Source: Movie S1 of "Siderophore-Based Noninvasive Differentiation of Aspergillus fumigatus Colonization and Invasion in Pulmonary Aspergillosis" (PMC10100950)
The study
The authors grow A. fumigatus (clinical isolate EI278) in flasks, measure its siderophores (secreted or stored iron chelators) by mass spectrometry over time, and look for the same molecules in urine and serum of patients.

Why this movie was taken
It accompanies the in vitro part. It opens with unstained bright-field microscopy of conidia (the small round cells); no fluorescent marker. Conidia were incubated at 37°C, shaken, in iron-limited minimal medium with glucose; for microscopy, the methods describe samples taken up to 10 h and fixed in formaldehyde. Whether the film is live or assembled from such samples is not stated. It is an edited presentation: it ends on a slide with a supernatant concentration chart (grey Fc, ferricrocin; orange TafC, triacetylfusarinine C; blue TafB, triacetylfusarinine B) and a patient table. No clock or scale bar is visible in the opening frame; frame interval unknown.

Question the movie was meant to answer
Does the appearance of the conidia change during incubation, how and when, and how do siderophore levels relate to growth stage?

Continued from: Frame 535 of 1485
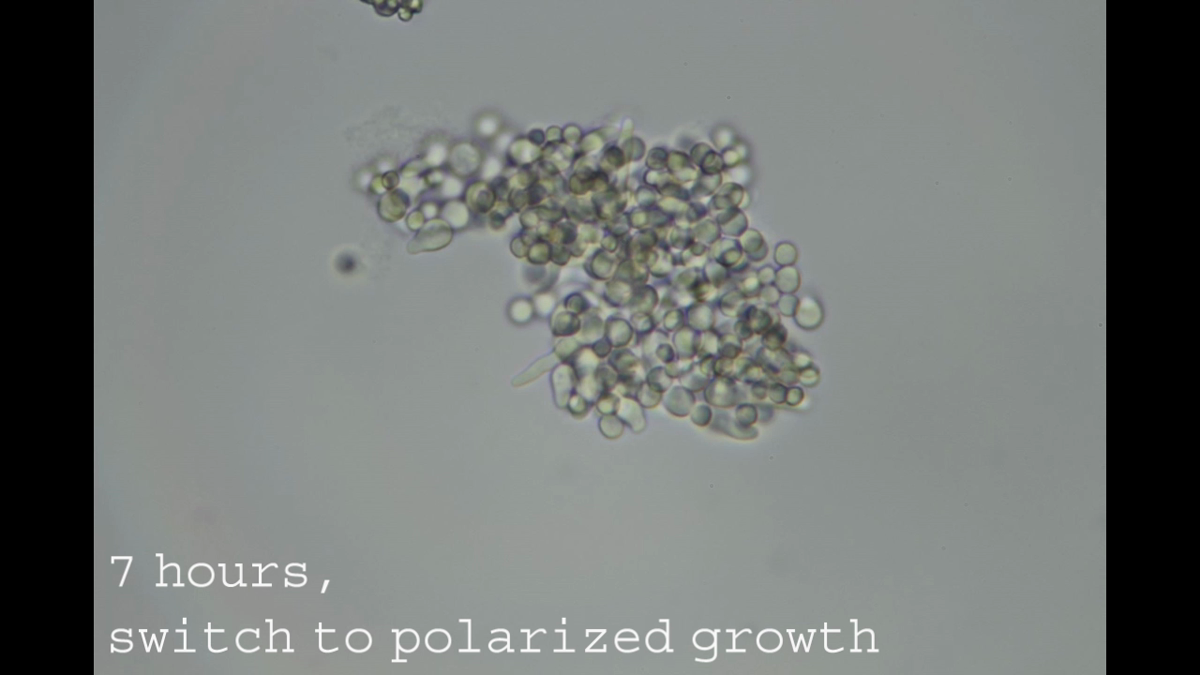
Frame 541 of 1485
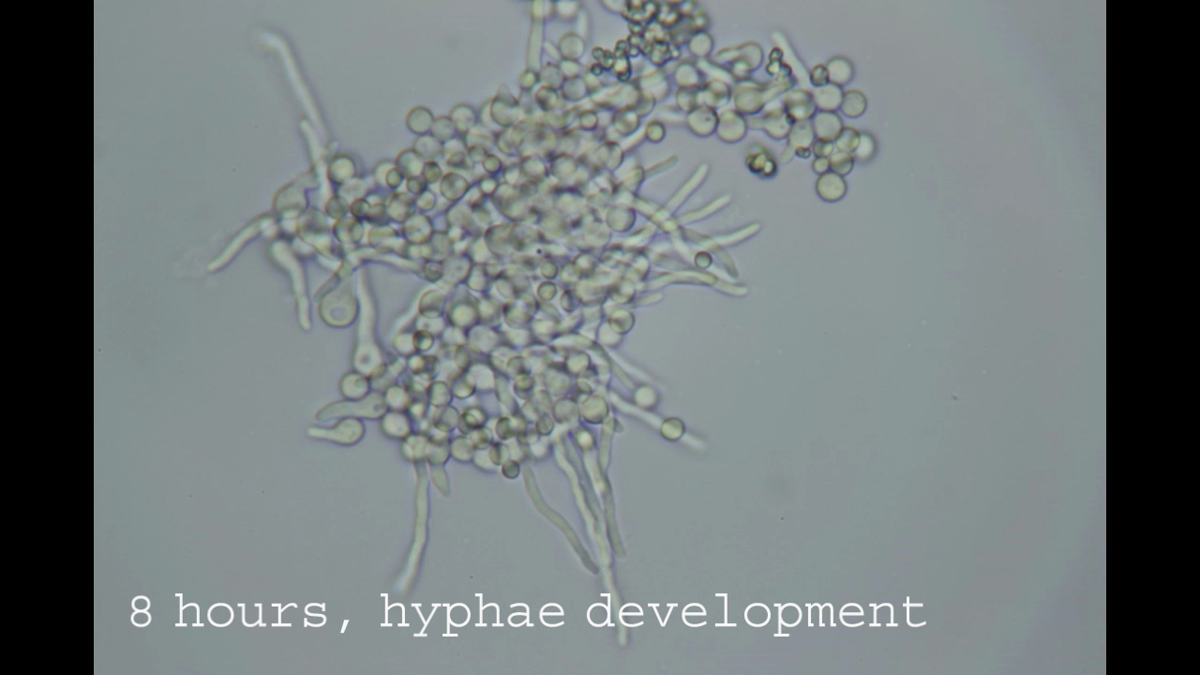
By the 8-hour sample, captioned "hyphae development", many conidia have turned from swelling to sustained tip growth. More than twenty germ tubes fringe the aggregate, the longest visible ones at least five swollen-cell widths long, compared with about two cell widths at 7 hours. Their nearly constant width fits wall insertion confined to the apex. In other work, vesicles gathering at the Spitzenkörper feed that growth. I see no clear branches or septa, so these are young hyphae. This is a new field, possibly a more advanced aggregate, so the jump gives no reliable growth rate.

Tubes now project from several sides, mostly outward, although some cross the clump. Avoidance of neighbours is possible, but inward tubes remain hard to see. Swollen round cells persist, and a few round conidia are still about as small as dormant ones, so germination is still asynchronous. Knots of tiny, dark bodies are a different matter: they are only about half to two-thirds as wide as dormant conidia, if magnification is unchanged, so they are more probably shrunken, dead or abnormal spores, or other particles, than conidia slow to wake.

The added surface and cytoplasm should increase iron demand, probably favouring TafC-mediated uptake, but secretion is not visible here.

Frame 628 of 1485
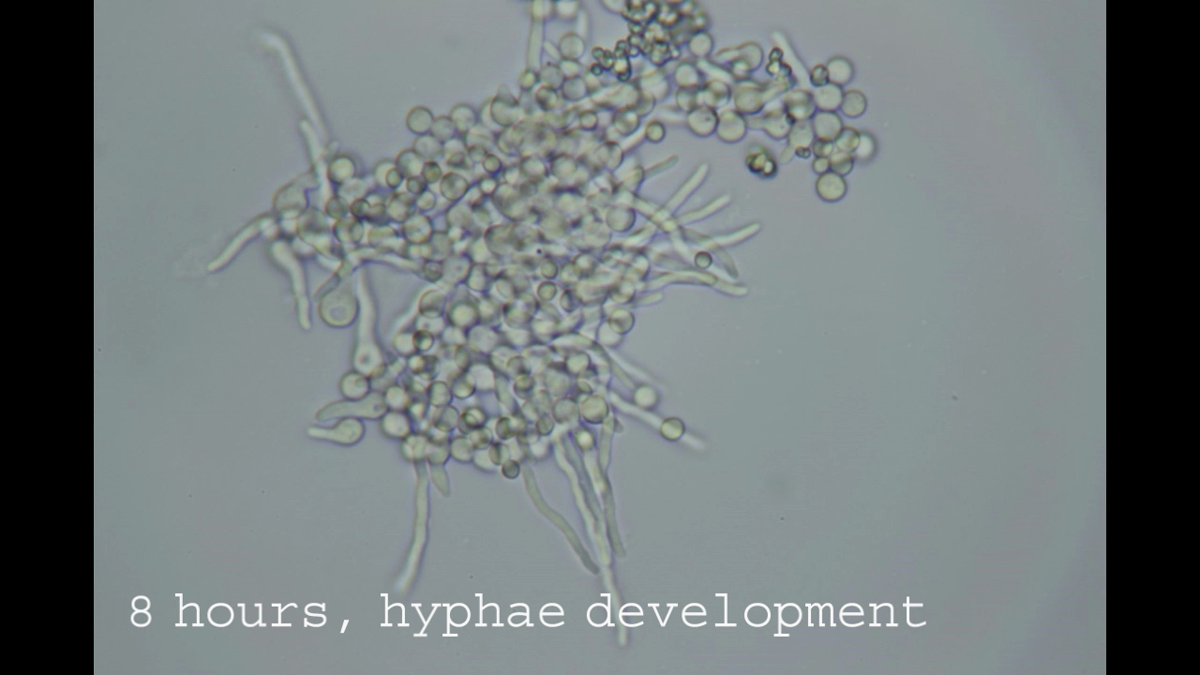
The young hyphae did not change over this interval: no tip advances, no branch appears and no round cell polarises. This again fits a held image of one 8-hour sample, so it gives no growth rate and no sign that growth has stopped.

The cells do hint at how a germling feeds its tip. At the aggregate's edge, one swollen conidium giving rise to a tube contains a large, rounded internal body, probably a vacuole, and another has a small, distinct spot. In other work, vacuoles enlarge in older parts of a germling while cytoplasm collects toward the tip, so the tube can lengthen without the spore body making an equal volume of new cytoplasm.

A few round conidia also sit along tubes, away from the main mass. They may be stuck there by exposed α-1,3-glucan or galactosaminogalactan, although simple overlap in depth could look the same.

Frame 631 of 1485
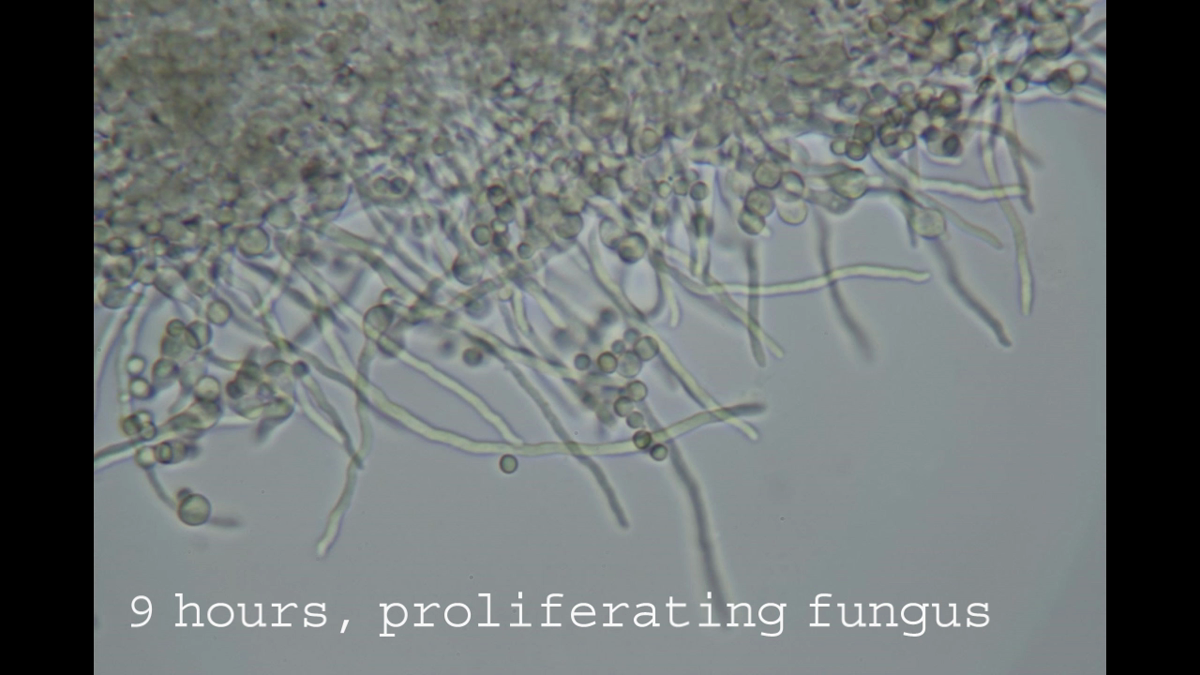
By the 9-hour sample, captioned "proliferating fungus", the young hyphae are knitting into a mat, probably the start of a pellet of the kind A. fumigatus forms in shaken culture. The longest traceable hypha spans more than ten swollen-cell widths, compared with at least five at 8 hours, while hyphal width looks similar, as expected if growth stays confined to the tips. This is another field, so the difference is not a growth rate.

The fungus is proliferating by adding hyphal length and cytoplasm, since these conidia do not divide. Nuclei would be multiplying inside, unseen here. A swollen conidium below the mat seems to carry tubes on two sides, perhaps a second germ tube, although it could simply overlie a hypha. I see no certain branch, because crossings look alike.

Small round conidia persist among the hyphae, so germination is still incomplete. The growing biomass should draw harder on scarce iron, favouring TafC secretion, which only the chemistry can show.

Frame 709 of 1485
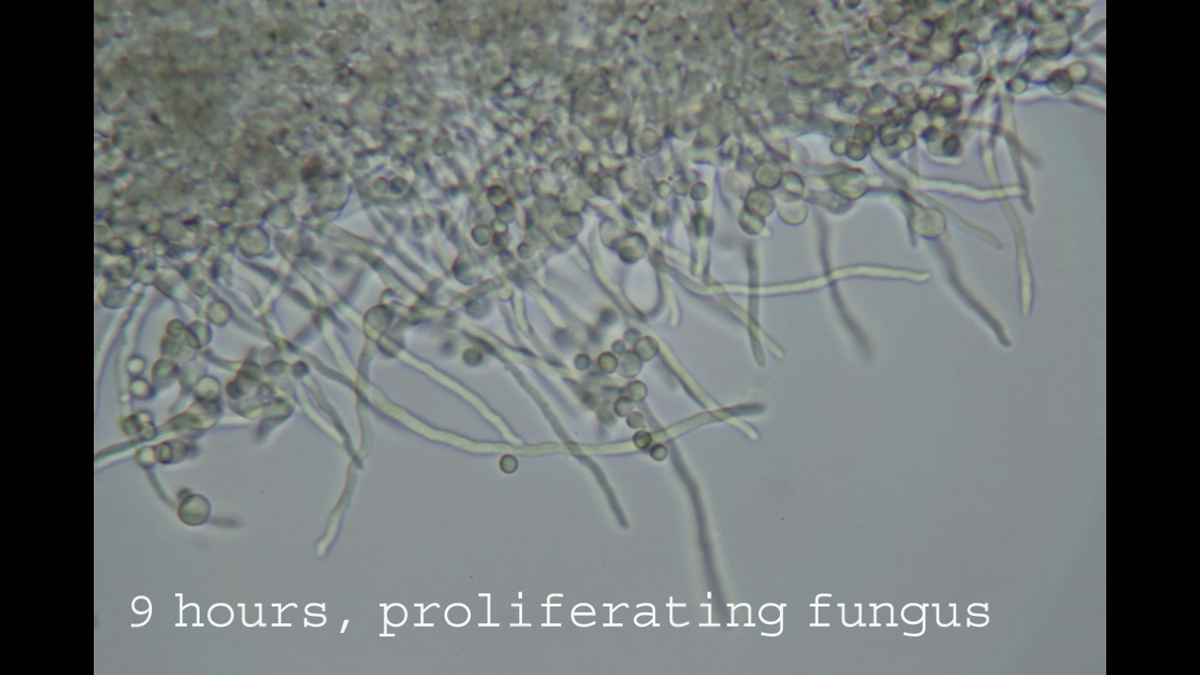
The young hyphae did not change over this interval: no tip advances, no crossing shifts and no small conidium swells. This again fits a held image of one 9-hour sample, so it says nothing about growth rate or mat expansion.

The mat's layout does suggest how it formed. Spore bodies crowd its interior while hyphae fringe the margin, mostly pointing outward, as expected if conidia clumped first and then germinated. In other work, Aspergillus pellets that arise this way are called coagulative. Hyphae tangling after germination could add to the mat, and its dense interior hides most tubes.

One slender hypha ends where it meets the longest one. Its tip may simply lie over or under the other, and I see no opening between them, so this is not evidence of fusion. Small round conidia among the outer hyphae sit next to open medium, again suggesting that their lag is not mainly due to poor access to nutrients.

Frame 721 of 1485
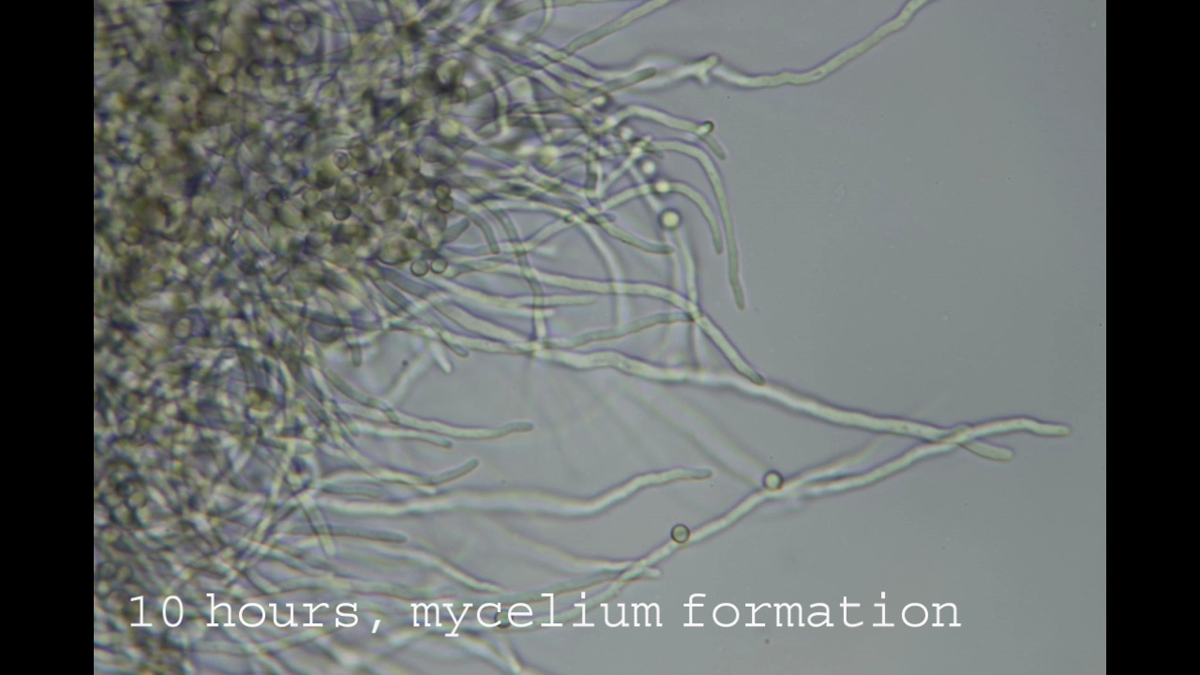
By the 10-hour sample, captioned "mycelium formation", the fungus is becoming a hyphal network: a dense core of spore bodies and tangled hyphae sends long hyphae into the medium. The longest traceable hypha spans roughly twenty swollen-cell widths, further than any at 9 hours, while hyphal width stays similar, so extension still appears confined to the tips. This is a new field, so the difference gives no rate.

Branching may be starting, but no case is certain. One outlying hypha bears two short knobs on opposite sides of the same spot, which could be young branches but look equally like another hypha's tip lying across it. A second long hypha seems to fork beside a small conidium, although one arm soon leaves focus and could be a separate hypha. In other work, branching multiplies growing tips once a hypha makes more cytoplasm and vesicles than one apex can use. Two long hyphae meet near their ends but seem to cross, without clear fusion.

Small conidia still lie on or over outer hyphae, so some spores remain ungerminated. More hyphal surface would give the fungus more membrane for TafC-iron uptake, but siderophore release still needs the chemistry.

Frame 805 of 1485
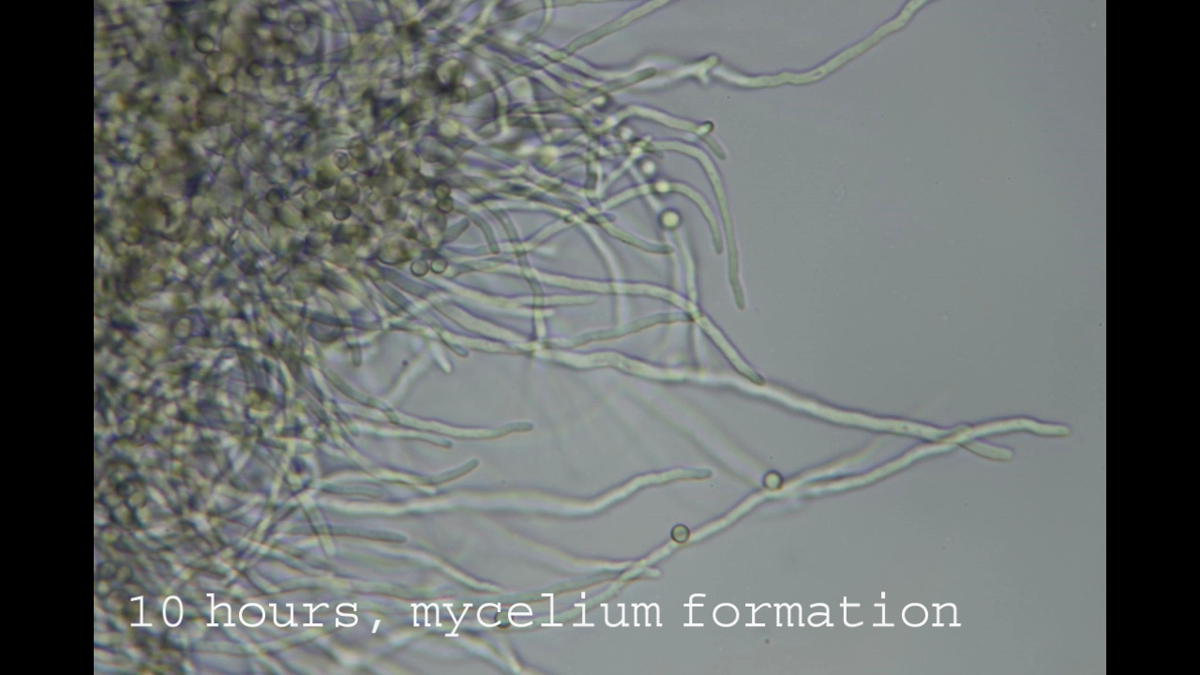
The mycelium did not change over this interval: no tip advances, the side knobs do not lengthen, the apparent fork does not open, and the small conidia on the outer hyphae stay round and in place. As with the earlier samples, this fits a held image of one 10-hour sample, so it does not show that growth has stopped or that iron has run out.

Hyphae of very different lengths emerge side by side from the same margin. Staggered germination would produce this, since late wakers start their tubes hours behind, although short hyphae may also start deeper in the core or leave the focal plane. A few neighbouring hyphae at the margin curve the same way near their ends. Mounting or fluid flow probably bent them together, but a shared growth response could look alike.

Known to be secreted and diffusible, TafC could serve early and late hyphae alike, provided they carry its uptake transporters; this image cannot test that.

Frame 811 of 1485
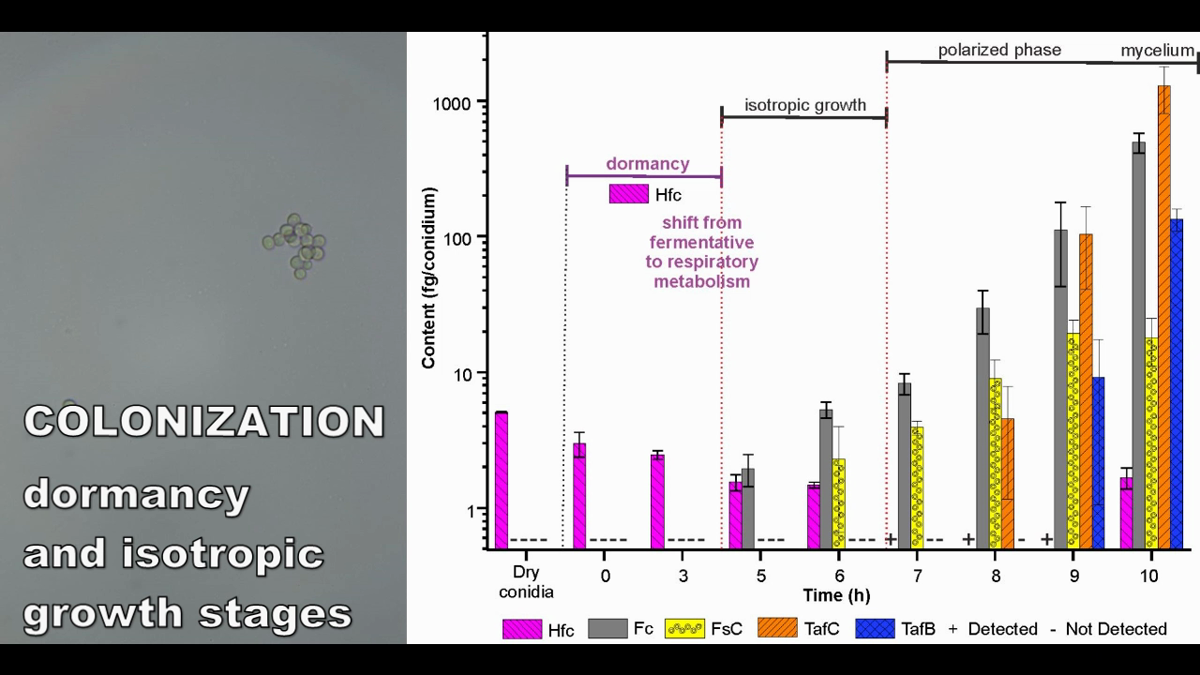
The fungus draws down part of its spore iron store and then adds much larger amounts of newly made siderophores as it grows, according to the chart of content per conidium over these stages. Hydroxyferricrocin (Hfc) is the only one measured through 3 hours, supporting the earlier idea of a spore reserve. It is about 5 fg in dry conidia, 3 fg at 0 hours and 1.5 fg by 5 to 6 hours. The later fall may supply iron for heme and iron-sulphur enzymes in the labelled shift to respiration, but the largest drop comes before any incubation, so leakage or handling probably contributes too. Hfc stays detectable at 7 to 9 hours and is quantified again, at about 1.7 fg, at 10. In other work Hfc is held mainly in conidia, so ungerminated spores could carry some of it.

Ferricrocin (Fc) appears at 5 hours, with swelling, and reaches about 500 fg at 10 hours. Fusarinine C (FsC) follows at 6 hours, TafC at 8, TafB at 9. SidG is known to acetylate FsC into TafC, which fits FsC levelling off after 9 hours while TafC rises more than tenfold. TafB may be a TafC breakdown product or a by-product of synthesis.

The axis does not say whether this is cell or medium content, so secretion remains unproven. Late values per conidium also include added hyphal biomass.

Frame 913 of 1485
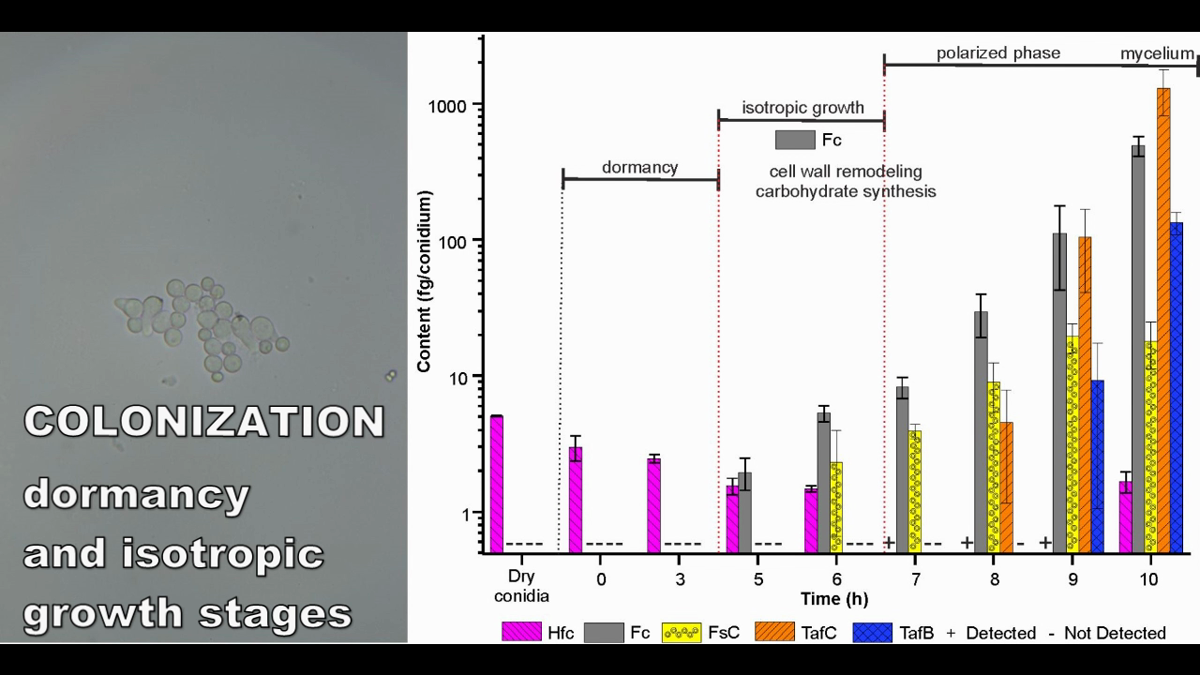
Swelling conidia are making new ferricrocin (Fc), which the chart now assigns to isotropic growth alongside "cell wall remodeling" and "carbohydrate synthesis". The data are unchanged, and those processes are the authors' interpretation, but the cells beside the chart, apparently the 6-hour sample, show the enlarged bodies that wall expansion must support.

Fc rises from about 2 to 5 fg per conidium between 5 and 6 hours while hydroxyferricrocin (Hfc) barely falls. Fc at 6 hours even exceeds all the Hfc lost since the dry spore, roughly 3.5 fg, so conversion cannot supply it all. Most is probably new synthesis, known to need SidA and SidC. It would give the growing cell an iron carrier and store, and perhaps a scavenger as well: in other work, germinating A. fumigatus secretes Fc about four hours before TafC, and losing the Fc transporter Sit1 slows germination when reductive iron uptake is also missing (PMC10269809).

A few conidia already bear short tubes, so the fusarinine C at 6 hours, despite its "isotropic" label, could come partly from early polarisers.

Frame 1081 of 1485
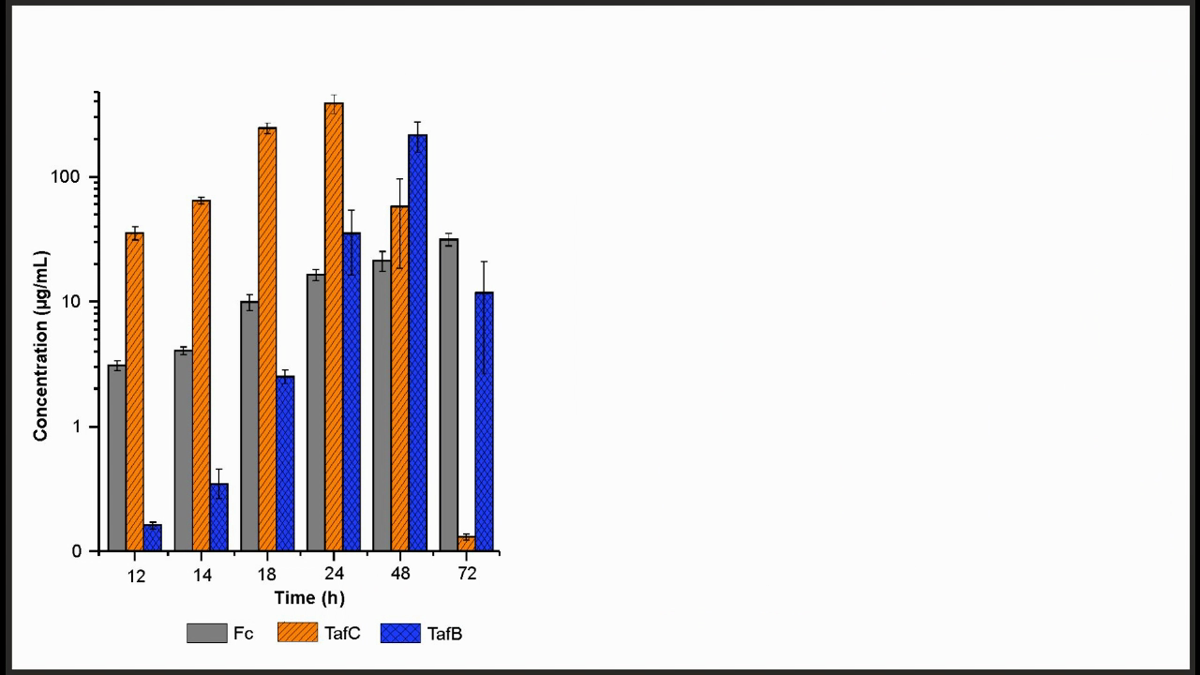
The fungus is releasing triacetylfusarinine C (TafC) into the medium, then losing that pool as triacetylfusarinine B (TafB) replaces it. In this supernatant chart TafC climbs from about 35 to 390 µg/mL between 12 and 24 h, then falls to about 58 at 48 h and nearly nothing at 72 h. TafB peaks later, near 215 at 48 h, before dropping to about 12.

That order fits hydrolysis of one ester bond in the TafC ring, favouring the breakdown origin I suggested for TafB. In other work, hyphae import iron-loaded TafC and the esterase EstB opens it to free the iron; extracellular hydrolysis could contribute. The two together fall after 24 h, so further breakdown or uptake probably removes both.

Ferricrocin (Fc) rises steadily from about 3 to 31. Besides its role as an intracellular store, Fc is known to be actively secreted by germlings and hyphae (PMC10269809), so this pool probably mixes secretion with release from lysing cells.

The preceding slide ties TafC to polarised growth and "invasion", but TafC is undetected at 7 h, after the first tubes, and no tissue is invaded here.

